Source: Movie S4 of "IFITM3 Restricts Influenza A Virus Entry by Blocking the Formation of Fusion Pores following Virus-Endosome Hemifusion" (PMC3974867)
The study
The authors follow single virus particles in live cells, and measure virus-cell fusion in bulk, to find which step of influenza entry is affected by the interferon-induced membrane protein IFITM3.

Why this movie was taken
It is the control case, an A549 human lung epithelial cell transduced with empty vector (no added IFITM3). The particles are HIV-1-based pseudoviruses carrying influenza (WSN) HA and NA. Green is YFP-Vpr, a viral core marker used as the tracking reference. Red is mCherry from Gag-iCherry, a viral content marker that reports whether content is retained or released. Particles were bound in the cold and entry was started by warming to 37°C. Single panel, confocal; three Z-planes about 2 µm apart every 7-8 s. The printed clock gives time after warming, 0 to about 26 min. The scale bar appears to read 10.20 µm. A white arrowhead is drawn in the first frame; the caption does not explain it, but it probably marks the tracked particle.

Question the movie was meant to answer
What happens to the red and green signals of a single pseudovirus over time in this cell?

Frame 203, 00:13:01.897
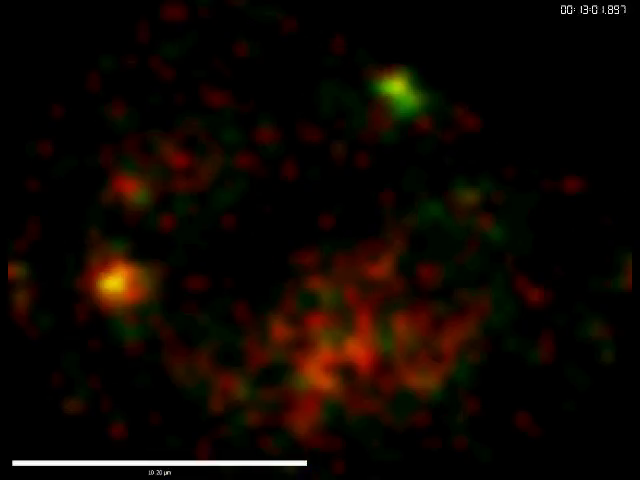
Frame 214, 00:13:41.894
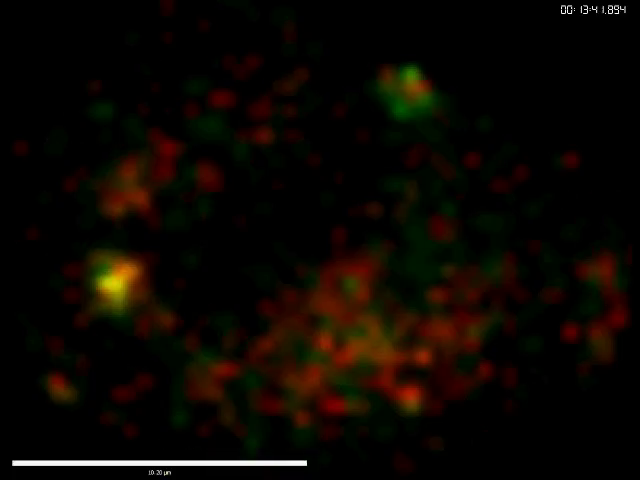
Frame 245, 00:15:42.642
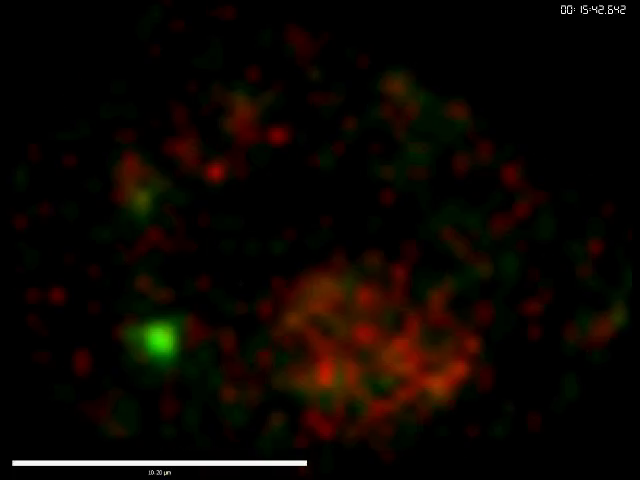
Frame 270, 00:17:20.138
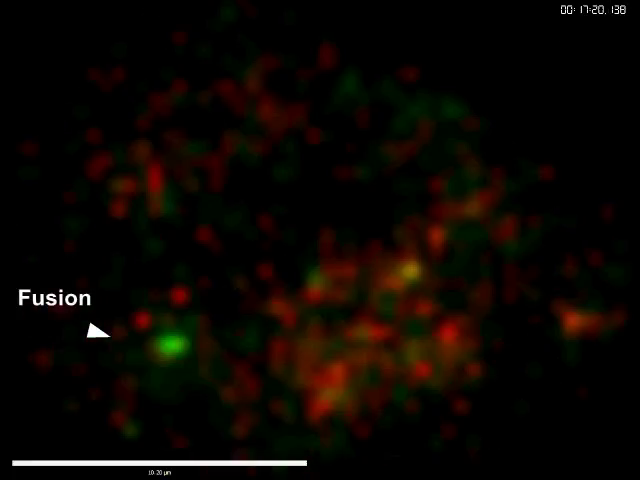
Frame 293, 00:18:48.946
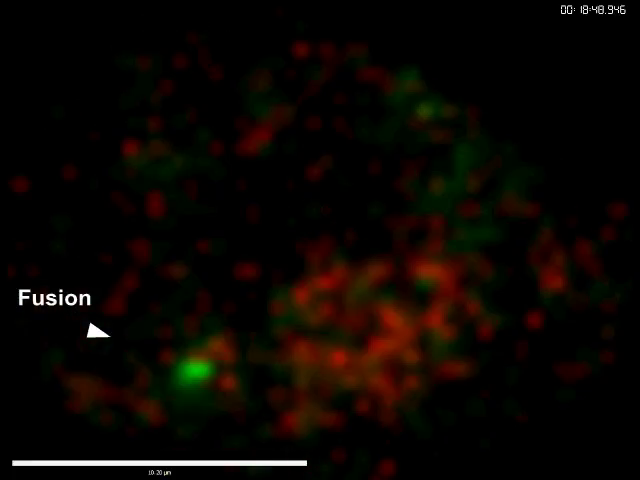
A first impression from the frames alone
Content release comes first and mobility follows: the confined particle becomes mobile only after fusion. Seen: the virion holds almost still for minutes, loses mCherry between 15:18 and 15:26 without YFP-Vpr loss, is still in place at 15:34, and has shifted about 2.3 µm by 15:42. It never returns to its earlier tight jitter. Known: WSN HA needs acid, so the compartment at the confined site was probably already an acidified endosome. Inference: either fusion freed the core from a tethered endosome, or a maturing endosome acidified and engaged motors within seconds of each other. In either case the fast run cannot have carried the virion to the acid that triggered fusion. One event could be coincidence.

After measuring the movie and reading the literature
Virus core becomes mobile around membrane fusion
One virus particle that had barely moved for ten minutes released its contents, jumped about 2 µm within sixteen seconds and then stayed roughly three times more restless, but with only one clear event we cannot tell whether the release caused the movement.

Whether fusion caused the movement could not be tested: that needs many release-aligned tracks, age-matched unfused controls and a membrane or pH marker. These movies hold two content releases. In one (S4) the change is clear; in the other (S5) it is partial.

In S4 the particle is confined near the cell edge for about ten minutes, opens, runs, and never settles back. I reduced the file to 195 unique time points. The content marker falls tenfold between 15:18 and 15:26 while YFP-Vpr is unchanged. The particle is still in place at 15:34 and 2.15 µm away at 15:42. Landmarks shift about 0.14 µm or less, and the old site empties as the new one fills. The median step then rises about threefold, with or without the jump, and at matched brightness.

Several measurements count against a simple 'release, then mobility'. In the last mCherry-positive frame the spot has already shifted 0.34 µm, though 18 of 95 earlier points show as much. The change-point is dated only to about half a minute. Unfused particles also start and stop: S1 shows bursts, the S5 particle was highly mobile in its first minutes, and the S4 step ratio of 4.0 is not far beyond values in unfused tracks, up to 2.8 by hand and 3.7 in unreliable automatic tracks.

For the link, S5's own change-point lands on its release, and its unfused neighbour shows no significant change.

The same laboratory has already shown that retroviral sub-viral particles abruptly become mobile on leaving the endosome, at about 0.30 µm² per second (PMC3349758), and that fusion can occur with or without motion (PMC3024281). Here the post-release estimate is 0.003: fifteen times the pre-release value, about a hundredfold below that free core. I infer that the object was probably loosened but not left free. Attachment to membrane or cytoskeleton is a guess, and brief freedom during the jump is possible. A maturing endosome that acidified and engaged motors together also fits. The first reader is right that the fast run cannot have carried the virus to its fusion site, since release precedes it.

Fig. 4A shows the displaced particle and Fig. 4B plots intensity only; Figs 2 and 8 add no motion analysis. The movement is real, but it is one event of a kind already measured in another virus.

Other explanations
1. Coincidence: the endosome started moving for its own reasons, about 32%. For: possible shift before mCherry loss; bursts without release in S1 and early S5; steps of at least 1 µm in 5 of 172 S1 intervals; adjacent-window threefold rises in 2 of 212 S1 and 8 of 68 S5-neighbour windows, while S4 and S5 do not peak at release by that measure in a special way; fusion with and without motion is printed (PMC3024281). Against: change-points in both release movies fall at or next to release.
2. Shared cause: maturation both acidified the virus and engaged motors, about 18%. For: endosome mobility correlates with maturation (PMC4065388) and post-fusion D is endosome-like. Untestable here: no pH or Rab marker.
3. Artefact (drift, retraction, particle swap, dim-YFP noise), under 5%. Against: a check. The early 0.34 µm shift may still be noise.
4. Free core throughout, under 5%: steps too small. Brief release during the jump with recapture is not excluded.

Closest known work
Nearest, opened: PMC3349758, same laboratory, ASLV. MSD rises abruptly when sub-viral particles separate from DiD-marked endosomes; D 0.30 and 0.16 µm²/s, with endosome and non-fused controls. Same: immobile before, mobile after. Differs: glycoprotein, cells, NH4Cl arrest, uncleaved Gag-GFP marker, membrane marker, much faster motion. Left as new: one influenza-HA event without arrest, with slow post-release motion.
PMC3024281 (opened): ASLV-Env fusion shown both without and with significant motility at content release; motion at release is thus variable.
PMC4065388 (opened): endosome mobility correlates with maturation; no before/after comparison in the passages read.
PMC6347298 (opened): influenza pseudovirus 3D trajectories coloured before and after fusion, used for IFITM3 co-trafficking.
PMC4625717 (opened): Vpr leaves post-fusion cores gradually, which may explain late YFP dimming.
PMC7055913 (opened): 'arrested' means hemifusion, not motion.
Search results only: PMC2904772, PMC12154174.

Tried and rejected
Repeated file frames (212 of 406 transitions) removed. Phase correlation gave unreliable drift and was replaced by cross-correlation with a known-shift control. Motion relative to the red cluster was rejected: its centroid is too noisy. Red-green separation before fusion is not above noise. Adjacent 10-step windows do not single out fusion. Automatic tracks in S1, S2, S3, S5 converge on the same spots and swap particles, so they are not independent controls and no rate was taken. The S1 hand track is lost near 5 min, so only later points were compared.

